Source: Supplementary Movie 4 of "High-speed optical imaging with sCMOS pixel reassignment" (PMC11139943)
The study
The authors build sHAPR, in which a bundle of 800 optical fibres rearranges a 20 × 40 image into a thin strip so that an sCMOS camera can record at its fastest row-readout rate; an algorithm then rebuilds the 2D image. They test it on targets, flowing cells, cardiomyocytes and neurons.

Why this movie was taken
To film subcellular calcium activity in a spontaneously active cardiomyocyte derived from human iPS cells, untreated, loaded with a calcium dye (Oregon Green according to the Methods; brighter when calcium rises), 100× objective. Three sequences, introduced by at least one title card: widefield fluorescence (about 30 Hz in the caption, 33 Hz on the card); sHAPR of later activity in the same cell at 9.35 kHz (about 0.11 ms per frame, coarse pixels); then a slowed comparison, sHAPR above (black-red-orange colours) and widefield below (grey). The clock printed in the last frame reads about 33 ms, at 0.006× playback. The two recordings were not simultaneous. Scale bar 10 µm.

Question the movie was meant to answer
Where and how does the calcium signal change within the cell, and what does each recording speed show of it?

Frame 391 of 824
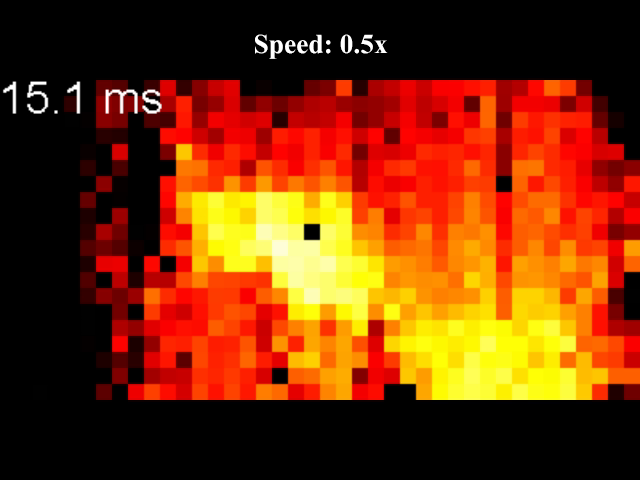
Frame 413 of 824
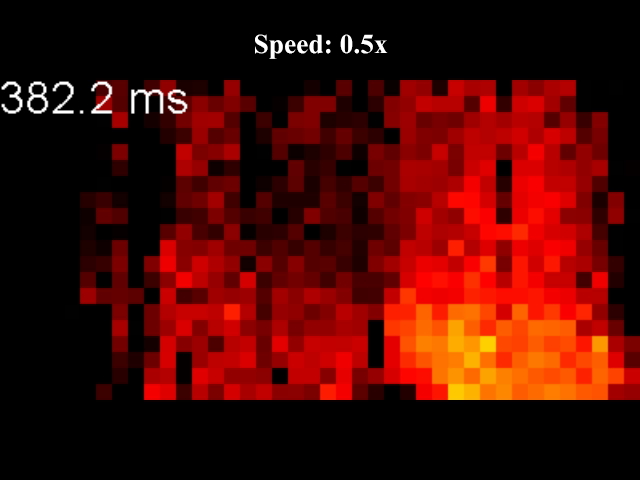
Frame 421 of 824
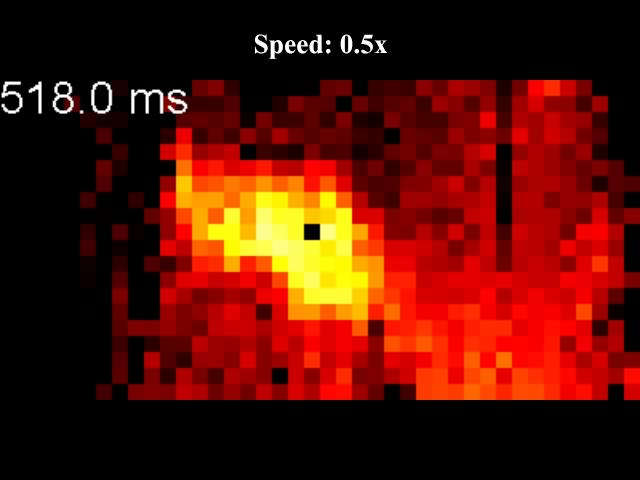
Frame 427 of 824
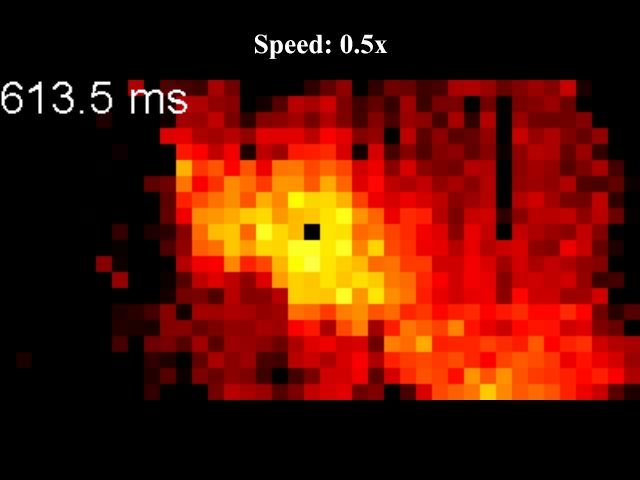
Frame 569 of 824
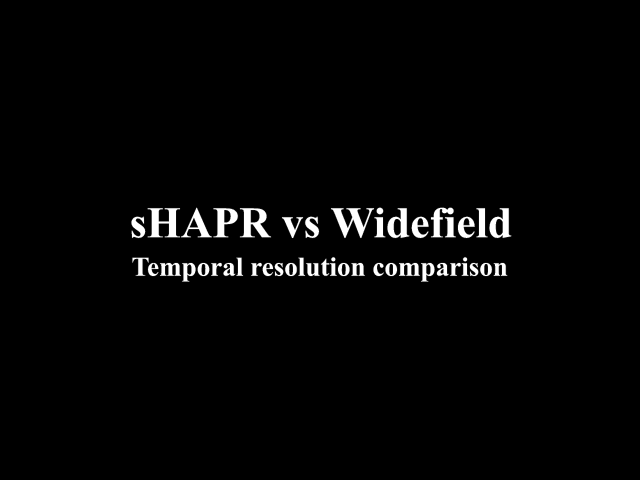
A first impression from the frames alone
A failed focus seems to reset the local release clock. Seen: full releases start near 0.45, 0.85, 1.21, 1.60, 2.12 and 2.55 s (notes 8 and 10). A focus of about 7 by 4 µm lights early at 1.91 s, only about 0.31 s after the last release, lingers for over 100 ms and does not spread. The next full release comes late, at 2.12 s, and the following one another 0.43 s later, so the zone does not return to its old schedule. Inference: a fixed external pacemaker should keep its phase, whereas a local clock set by store refilling and receptor recovery would be delayed by a partial discharge. Counter-evidence: the smaller failed foci in widefield at 1254 and 2409 ms caused no interval longer than 0.44 s, so a reset may need a larger or longer failure. There is only one such event, and it occurs while the dye signal is collapsing, so light damage is also possible.

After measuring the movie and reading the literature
Local calcium failure before one late release
In one heart-muscle cell, a small patch released calcium early without spreading and the next full release came late, but this was seen once, in a fading recording, so it does not show that a local clock was reset.

A reset cannot be shown here. It would need many failed foci of different sizes, a voltage record and a test of store refilling; this movie offers one large failed focus, in one recording of one cell. A complete reset of the measured 0.375 s cycle even predicts the wrong time, about 2.26 s instead of 2.13 s.

What is seen is solid. A zone at the cell margin releases calcium at 0.46, 0.84, 1.20, 1.59, 2.13 and 2.54 s. At 1.89 s a focus lit and lingered to about 2.05 s without recruiting its surroundings: 15 pixels passed the threshold against 95 and 67 in the neighbouring releases, and none in four control troughs. Its summed signal was about 19% of the next full release. An automatic detector missed it. The interval containing it, 0.54 s, is the longest of 12; the other 11 lie between 0.34 and 0.43 s.

The cause is untested. I favour ordinary refractoriness: the usual site fired 0.30 s after the last release, sooner than any full release followed another, and neighbours did not follow. Several measurements go against a stronger version. The focus was not specially weakened in the next release, so local depletion is not supported. The next release began about 4 µm away, but widefield starting points move as far without such a failure. Failure to return to the old schedule means little, because widefield also stayed off schedule after one short interval. Four of four smaller widefield foci caused no lengthening, although at about 2-7% of a full release they are not equivalent tests.

The chief rival is falling excitability or light damage. Signal was collapsing, and spread from core to upper edge took 42-63 ms early but 86-93 ms from the release before the failure onward. Raising the display floor on earlier sHAPR releases lengthened their lags too, to 86-100 ms, so this slowing may be partly or wholly a display effect. Chance irregularity and an irregular membrane pacemaker also remain.

The source paper already plots the event. Fig. 3g-h appears to be the same recording offset by about 0.8 s, and a white arrow marks the small focus as "temporal irregularity". The text read mentions rhythm near 300 ms but no delay or reset. The nearest paper opened reports early local releases at about 0.3 s in pacemaker cells; theory already gives refractoriness followed by random waiting. What remains new is one instance of a non-spreading release followed by a partial delay.

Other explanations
1. Falling excitability or light damage in the sHAPR recording (about 30%, may act together with the first). For: cell-body signal falls about e^(-1.19 t) to 1.8 s; core-to-upper-edge lag was 42, 63, 57, 93, 88, 86 ms in sHAPR against 35-49 ms in widefield over the same windows, and was already long before the failure. Control: raising the floor on widefield data left its lags at 35-52 ms, but raising it by 0.2 on the sHAPR data itself lengthened the second and third lags to 100 and 86 ms, so part or all of the apparent slowing may come from display clipping. Against: the last interval returned to 0.410 s with full spread.
2. Ordinary irregularity with no causal link (about 20%). For: n=1; widefield had one uncorrected short interval (0.336 s) leaving later releases 0.09-0.14 s early. Against: 0.539 s is well outside the other 11 intervals.
3. External membrane pacemaker with an irregular or dropped beat (about 5%). For: Fig. 3g has a second white arrow at another site at about the same time, and a weak right-edge rise occurs at 1.91 s. Against: that site also rises at about 0.9 and 1.51-1.55 s, not locked to the zone. No voltage record, so not excluded.
4. Noise or display artefact for the focus: rejected by 0 pixels in 4 control troughs and by the authors' own plots, although the automatic detector missed it.

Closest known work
Nearest opened: PMC5612473, pacemaker cells: local releases 302-321 ms after a transient with cycles of 375-392 ms, linked to cycle length. Same: early local release at about 0.3 s in a cycle near 0.4 s. Differs: there they help time the next beat; no failed-focus delay in the passages read.
PMC3656860 (opened): theory; refractory period after depletion, then random waiting, so timing runs from the last depletion. No partial-failure test in the passages read.
PMC3567046 (opened): human iPSC-derived cardiomyocytes with repeated sparks at the same sites; no interval effect in the passages read.
PMC6062622 (opened): refractoriness and synchronised spontaneous release in rat trabeculae, first at 310 ms.
PMC10205181 (opened): recurring spark sites in rat myocytes.
PMC11139943 (source, opened): same event, arrowed as irregular.
PMC10754692 (abstract only): cumulative refractoriness in IP3-driven spikes. Sobie et al. 2005 (J Physiol 565:441), cited in a check, could not be opened under the id tried.
Left as new: one instance in which a non-spreading release of about 19% of full size preceded a partial delay.

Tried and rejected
Noise: rejected by trough controls. Complete reset of a 0.375 s cycle: 0.135 s off. Strict fixed schedule: releases are 0.17-0.21 s late, but widefield also stays off schedule after a short interval, so failure to return is not diagnostic. Start-site shift as evidence of a spent focus: withdrawn, because widefield start points jump as far. Local depletion at the focus: not supported. Lag growth as clean evidence of falling excitability: confounded by the display floor. Automatic focus detector: failed its positive control in sHAPR, so unused. Widefield foci as replicates: intervals holding them were 0.428, 0.432, 0.336 and 0.415 s, not lengthened but not of comparable size; the 1.62 s focus is weak, and the 1.25 s focus is followed by a second adjacent slow focus leading into the 1.36 s release. Movie 5: no regular zone, and its widefield part was not usefully measured. The first sHAPR release starts before the first displayed frame.

